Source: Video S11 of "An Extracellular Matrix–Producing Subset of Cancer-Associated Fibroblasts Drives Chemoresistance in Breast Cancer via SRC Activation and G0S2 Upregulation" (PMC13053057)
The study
The authors grow human triple-negative breast cancer cell lines in a 3D collagen gel inside microfluidic "tumor-on-chip" devices, with or without fibroblasts isolated from patients' breast tumors, add chemotherapy drugs, and follow the cells by live imaging.

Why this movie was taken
It is the condition with cancer cells alone and drug, to be compared with a matching culture that also contains fibroblasts. Only MDA-MB-436 cancer cells were seeded, in type I collagen, with 1 µM paclitaxel in the medium. Single panel: transmitted light (grey) overlaid with two fluorescent channels. Red is CellTrace, a live dye used to stain the cancer cells before seeding. Green is the CellEvent Caspase-3/7 reagent, which reports apoptosis. Widefield, 5x objective. Images were acquired every 30 min; the 66 movie frames appear to be about 1 h apart. The printed clock runs from 0 h to 65 h, although the caption gives a length of 72 h. Scale bar 100 µm.

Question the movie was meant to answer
How do MDA-MB-436 cells cultured without fibroblasts behave over time in the presence of paclitaxel, and does the apoptosis signal change?

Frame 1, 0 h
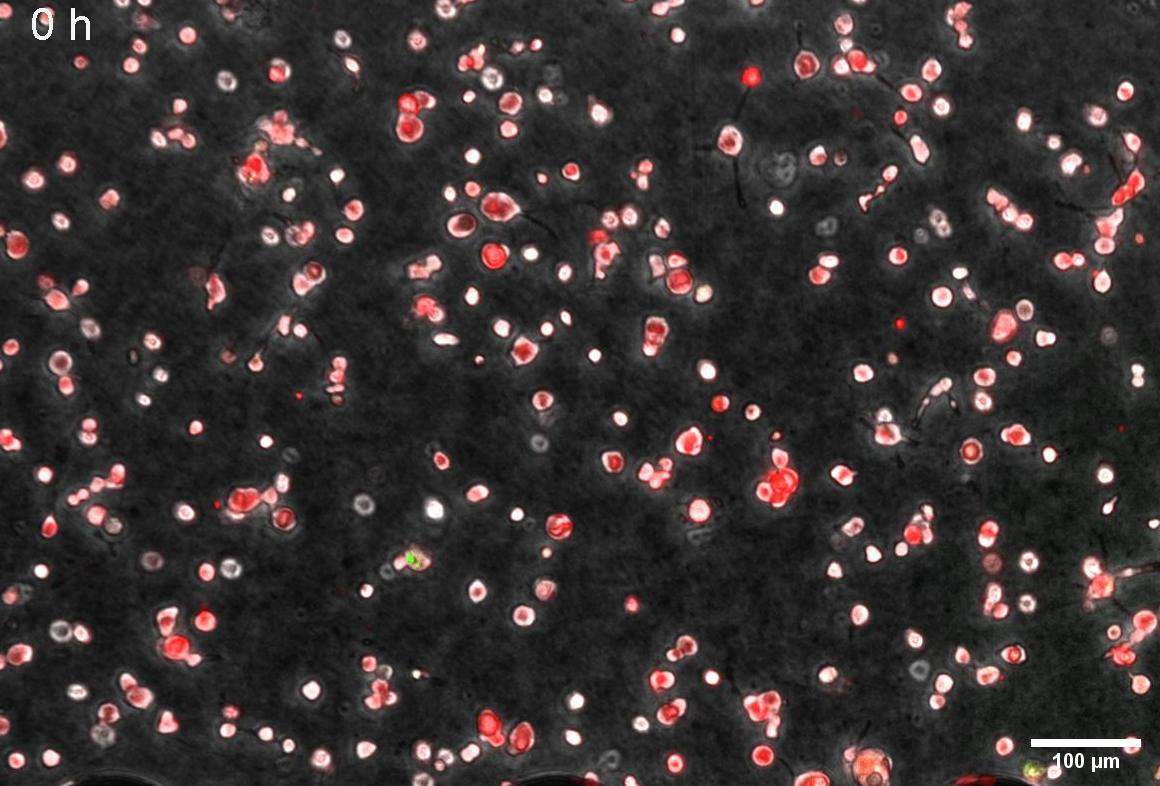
MDA-MB-436 cells, a mesenchymal-like triple-negative breast cancer line, sit dispersed through a type I collagen gel as single cells and small clusters, with no fibroblasts to supply matrix remodelling or survival signals. In such a gel, cells normally grip the fibrils, extend protrusions, crawl and divide, and all of this involves dynamic microtubules.

Paclitaxel binds β-tubulin and stabilises those microtubules. In other work, this disturbs the spindle and holds dividing cells in mitosis, after which they die or slip out undivided, often multinucleate. Killing is therefore usually spread over many hours, as cells reach mitosis at different times. The CellEvent reagent tests for this: active caspase-3/7 cuts its peptide, freeing a dye that binds DNA.

At 0 h the population is largely non-apoptotic. Most cells hold CellTrace, and only about two show clear caspase signal, probably background death from handling. Most cells are round, but several already extend long, thin processes into the collagen, so some have engaged the matrix. Cell size varies widely; the largest may be polyploid, which this line could contain before any drug effect. The few pale, CellTrace-poor rings could be dead cells or cells out of focus. Roundness alone cannot identify mitotic arrest here, since recently embedded cells are also round.

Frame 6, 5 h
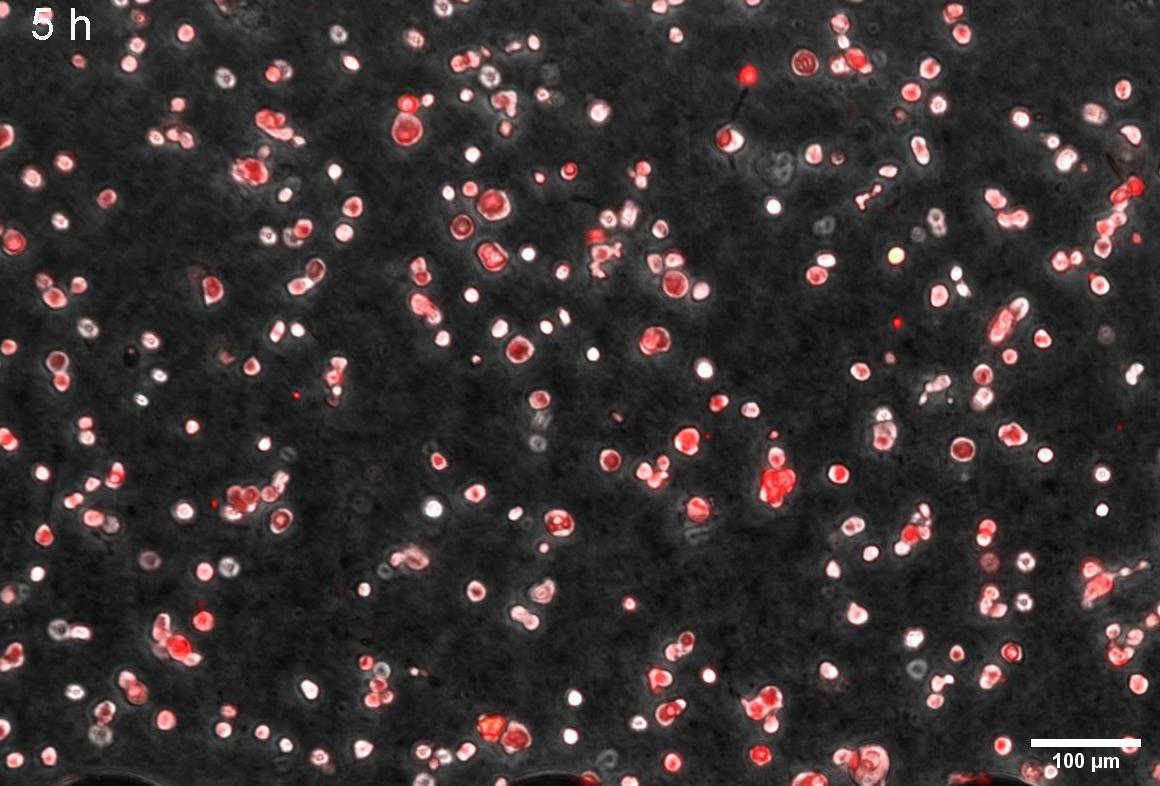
Paclitaxel has not yet caused widespread killing, but cells are dying one by one and some survivors are losing their grip on the collagen. Caspase-3/7 signal appears in different cells at different times and soon dims: the clearest cell at 0 h has lost most of its signal within about 2 h, another is bright at 3 h and nearly dark by 5 h, and a compact cell lights up at 4 h. Each frame therefore undercounts cumulative death. The dimming probably reflects dye and DNA leaking from disintegrating cells, though bleaching could contribute.

Several cells holding CellTrace pull in their processes and round up without caspase signal; one large cell loses its long process and becomes nearly spherical. Stabilised microtubules may be undermining polarity, or some cells may be entering mitosis; without a chromatin marker these cannot be separated. One round cell does elongate and pinch into two similar round bodies at 2–3 h, and the pair holds at 5 h, which looks like a completed division; it may have been in late mitosis before the drug acted. Most cells barely move. This movie alone cannot assign these early deaths to paclitaxel rather than embedding stress.

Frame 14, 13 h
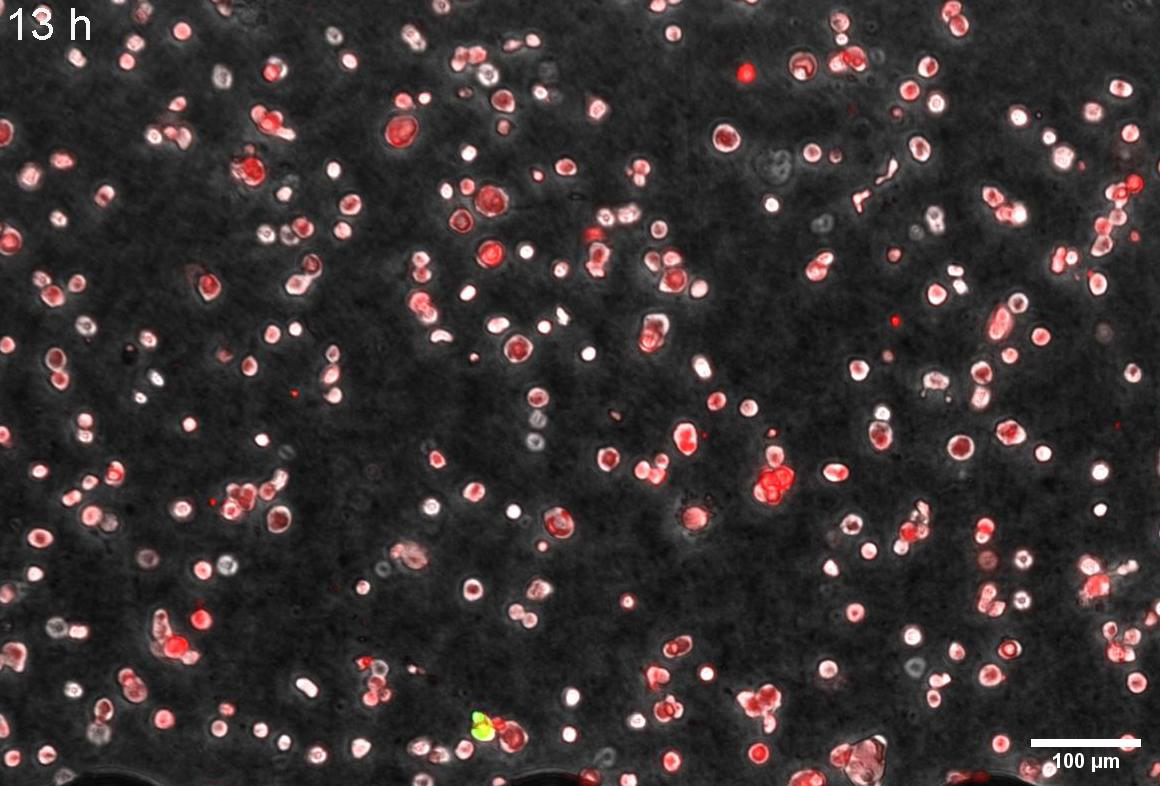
Apoptosis stays rare and scattered through 13 h, so paclitaxel has not yet triggered a visible wave of caspase activation. The compact cell lit at 5 h has lost its signal by 7 h, and one at the edge of the field appears only briefly around 9 h. A cell beside a large rounded neighbour behaves differently: its caspase signal is faint at 5–6 h, builds to a peak around 12 h and is still strong at 13 h, as its CellTrace fades and its body becomes lobed. Execution can therefore last many hours in one cell and an hour or two in another.

Most other cells keep CellTrace, with no obvious rise in cell number. Several stay round and caspase-negative, which could be prolonged mitotic arrest, but lost adhesion fits too. Rounding is not always final: the large cell that lost its long process by 5 h shows a new thin, straight process by 12–13 h, so it can still probe the collagen. Others change outline, so their actin cortex is probably active, yet few travel. MDA-MB-436 divides slowly (doubling time about 45 h in one 2D study of a stem-like subset, PMC8247099), so many cells may not have reached drug-sensitive mitosis. Small rounded granules around one CellTrace-positive cell may be blebs or caspase-negative damage.

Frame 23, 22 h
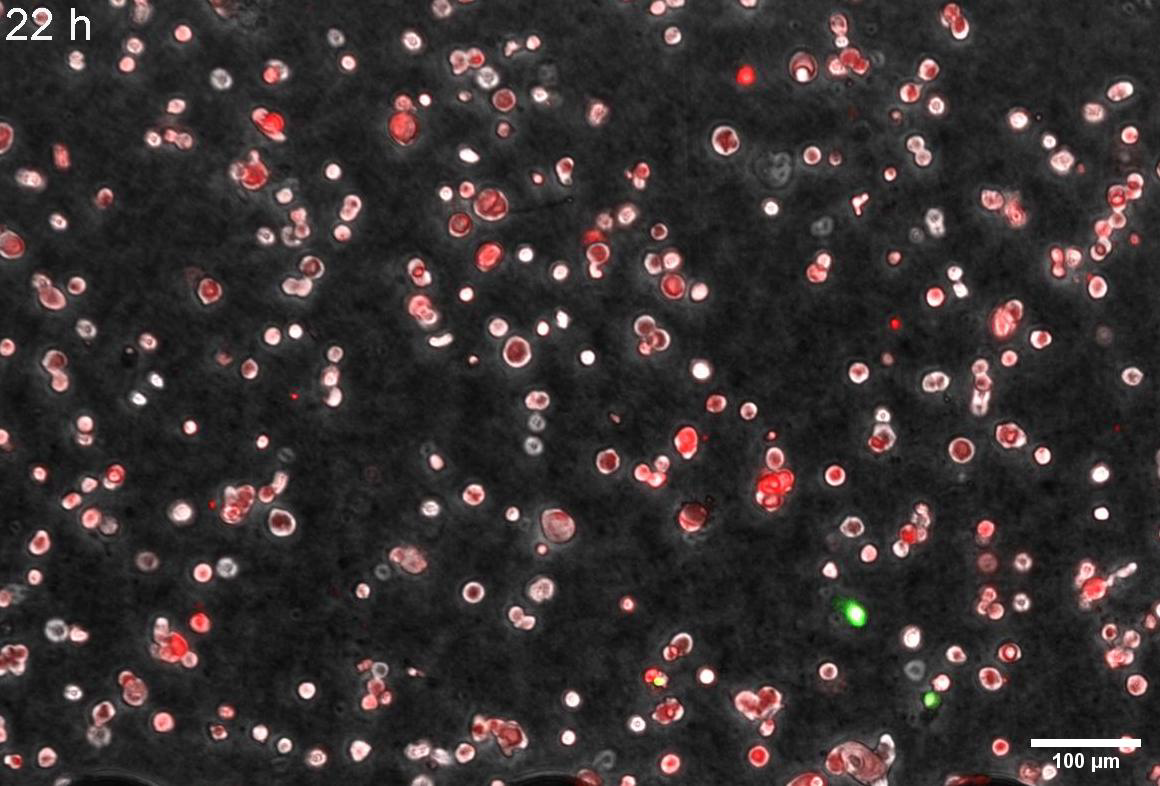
Apoptosis still runs as an asynchronous trickle: at 22 h three cells carry caspase-3/7 signal at once, more than at 13 h but too few to call a wave. The lobed cell beside its large neighbour fades by 14 h and is dark by 16 h, so its longer signal was also transient. A small cell already ragged at 13 h lights at 17–19 h and is dark by 20 h, so body damage can come hours before visible signal. The brightest cell at 22 h held CellTrace and no caspase signal until then; it became briefly lobed at 16–17 h and rounded again before lighting. Staggered mitotic entry under paclitaxel would fit, but no arrest was seen before these deaths.

Most cells remain rounded, CellTrace-positive and nearly stationary. The large cell with the new thin process is an exception: it holds the process, tipped by a small bead about 60 µm away, through 22 h, so paclitaxel has not abolished protrusion in every cell. Another large cell with patchy CellTrace becomes bigger and paler from about 16 h without caspase signal; slippage into a multinucleate state or non-apoptotic swelling are both possible. Its granule-ringed neighbour keeps CellTrace, though unevenly, with one side paler by 19–22 h.

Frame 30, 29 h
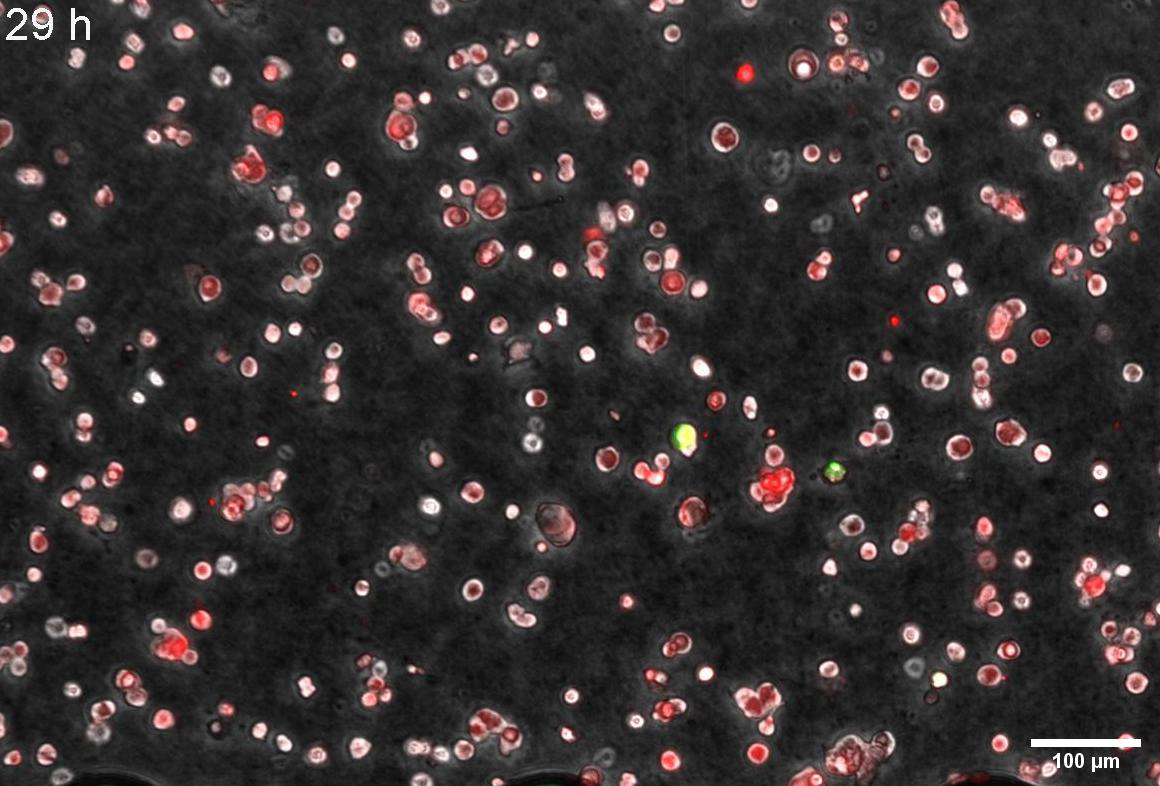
Apoptosis continues cell by cell, perhaps slightly more often and now including large cells, but most of the population stays CellTrace-positive and caspase-negative. One large cell is smooth and round at 22–24 h, is shrunken and ragged with only a speck of caspase signal beside it at 26 h, shines throughout its body at 27 h, and is a dark, granular remnant by 28 h. Contraction and blebbing before peak signal fit executioner caspases cutting the cytoskeleton; the abrupt loss probably reflects membrane rupture. Death from prolonged mitotic arrest would fit its long rounding, but chromatin is not visible. Another puts out a bleb at 27 h and lights at 28 h.

Timing differs greatly between cells. The brightest cell at 22 h is dark by 23 h, whereas a CellTrace-rich cell condenses, lights at 23–24 h and still holds signal at 29 h, presumably because its corpse leaks slowly. One elongated cell rounds into a lasting doublet at 23 h, so a division may have finished in the drug, although lobing could look similar.

The large patchy cell stays swollen, pale and caspase-negative. Its granule-ringed neighbour now changes in the same way: by 29 h its CellTrace sits as a crescent around a clear interior. Slippage and non-apoptotic vacuole formation both remain possible.

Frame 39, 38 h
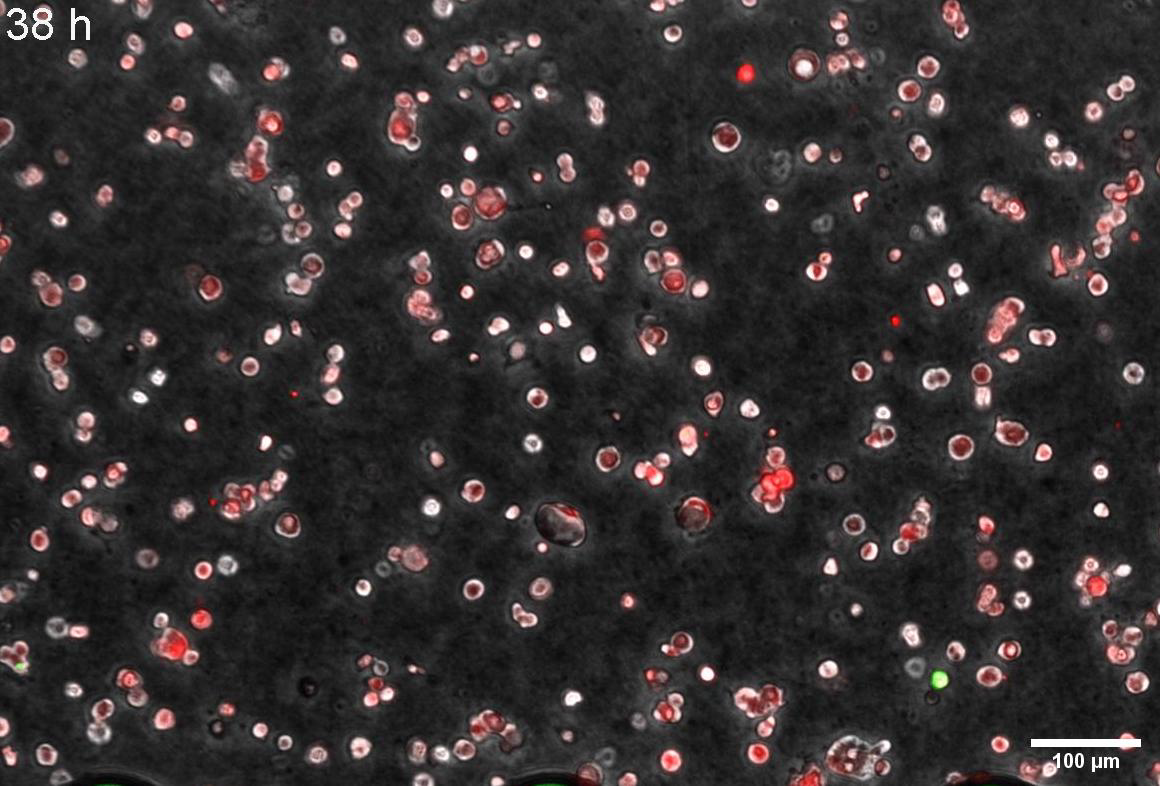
Apoptosis continues as separate, short events, now more frequent: about eight sites newly light between 30 and 38 h, against about five in the preceding interval, while most cells stay caspase-negative and nearly stationary. New caspase-3/7 signals appear in turn near the lower edge at about 31, 34 and 35 h and in one of a CellTrace-bright pair at 36 h; all have faded by 38 h. By contrast, a small cell weakly positive at 29 h is still lit, and much brighter, at 38 h, so the pace of execution varies widely.

The cell lit since 23–24 h fades to little caspase signal by about 36 h yet keeps CellTrace, probably because that dye is bound to proteins in the corpse. CellTrace retention therefore does not prove survival. CellTrace is also dimmer overall than at 0 h, from bleaching, loss or dilution.

The swollen cell, about 26 µm across at 0 h and now about 45 µm, holds CellTrace mainly along one side of a clear interior, and its granule-ringed neighbour shows the same crescent. A large vacuole fits both better than slippage alone. A large cell at the lower edge also becomes pale and vacuolated. One single cell becomes a doublet, so occasional division remains possible despite paclitaxel, though lobing could look similar.

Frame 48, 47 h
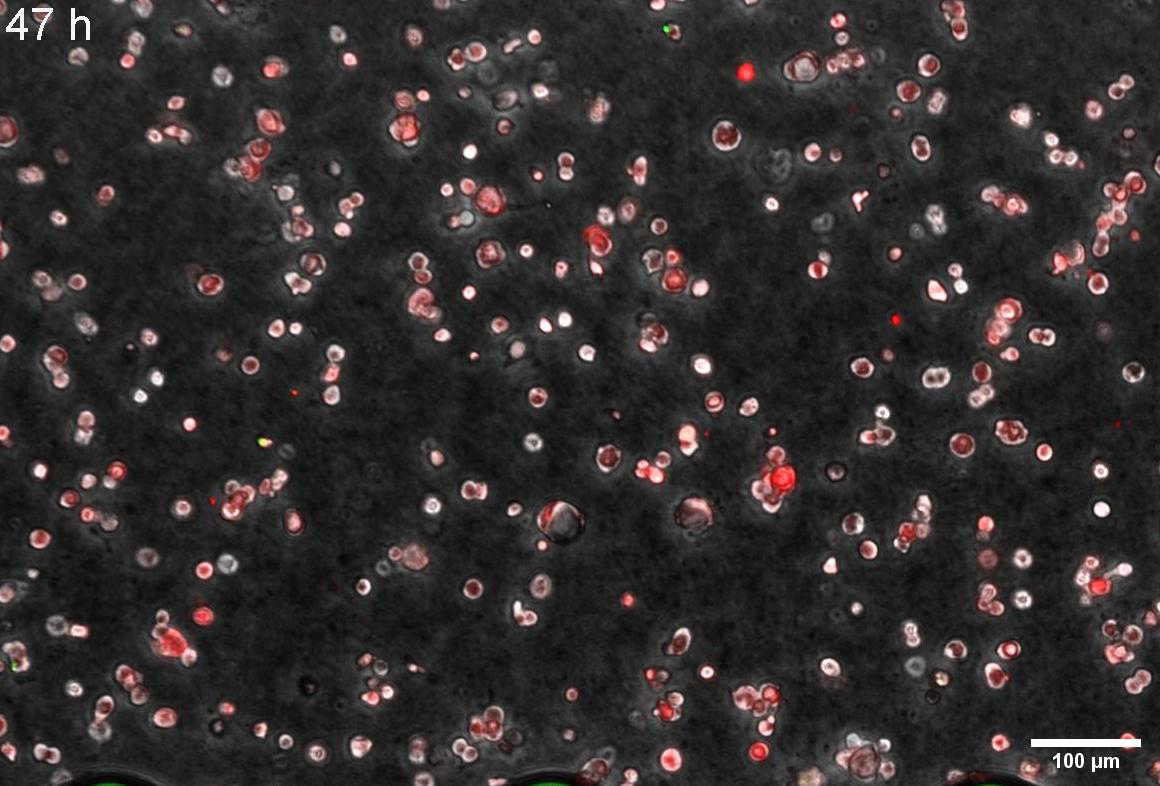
Apoptosis still removes MDA-MB-436 cells one at a time, with no synchronised wave after 47 h in paclitaxel. One large cell contracts at 42 h, shines throughout at 43 h and is a faint, ragged remnant by 44 h. Another, beside a large CellTrace-positive neighbour, is intact at 41 h, breaks into a dense fragment and a pale sphere by 42 h, has strong caspase-3/7 signal at 44 h and is a caspase-dark fragment and pale ghost by 46 h. Its neighbour is unaffected, so death does not visibly spread. The small cell bright at 38 h fades gradually from about 42 h, and two new positives are lit at 47 h.

A different pattern appears in one large CellTrace-positive cell with attached lobes. A broad caspase-positive patch lies over it at 41 h; from 42 h only a small focus remains, shifting from hour to hour within a body that keeps reshaping. A dying neighbour engulfed by a living cell would fit, but so would a fragment lying above it.

The two vacuolated cells remain caspase-negative, and their CellTrace-rich cytoplasm shifts around the clear interiors, which suggests mobile, perhaps living cells. Another round cell pinches into a doublet at 40 h and stays one through 47 h, consistent with division despite paclitaxel, although lobing remains possible.

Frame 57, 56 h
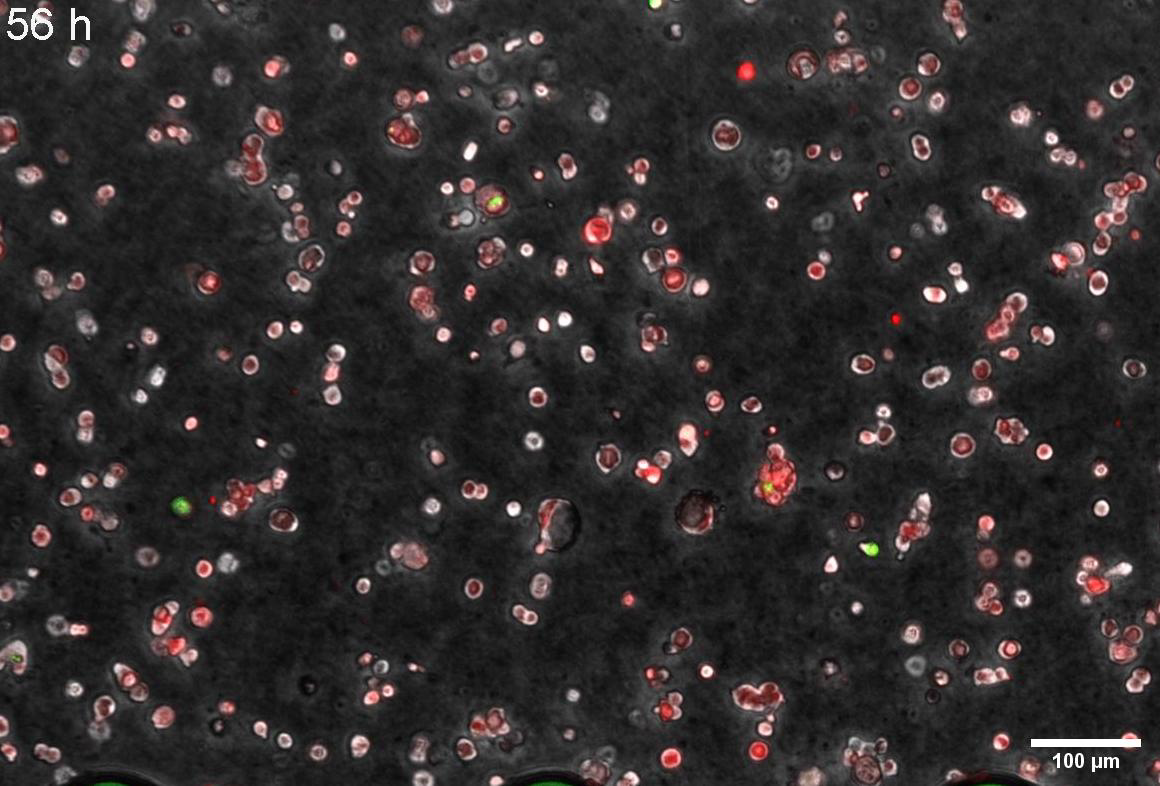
Caspase activation is still asynchronous: about six sites carry CellEvent signal at 56 h, but the hourly count swings from about seven at 51 h to one or two at 52–53 h, so one frame cannot show acceleration. About nine sites light over this interval, as in the last. One CellTrace-positive round cell shrinks by 50 h, lights at 51–52 h and stays strong through 56 h beside a small bleb. Another cell turns weakly positive at 53 h and bright by 56 h. Faster deaths overlap these: a compact cell lights at 50 h and is dark by 52 h.

Two late signals are foci: one in a cluster whose bright round cell had become lobed, the other in the large neighbour of the cell that died at 44 h. The latter begins as a CellTrace-rich spot at the rim at 53 h, gains caspase signal at 54 h and moves inward by 56 h, while the host keeps its thin process in the collagen. An engulfed apoptotic body fits this, though a condensing nucleus or an overlying fragment is possible. The focus in the lobed cell also keeps shifting.

The neighbour of the first vacuolated cell now looks dark and granular with a ragged rim, but mainly because its clear compartment fills most of the body; its CellTrace crescent has moved to another side. Another large cell's clear compartment shrinks, so clearing may be reversible. Most cells remain caspase-negative and nearly stationary.

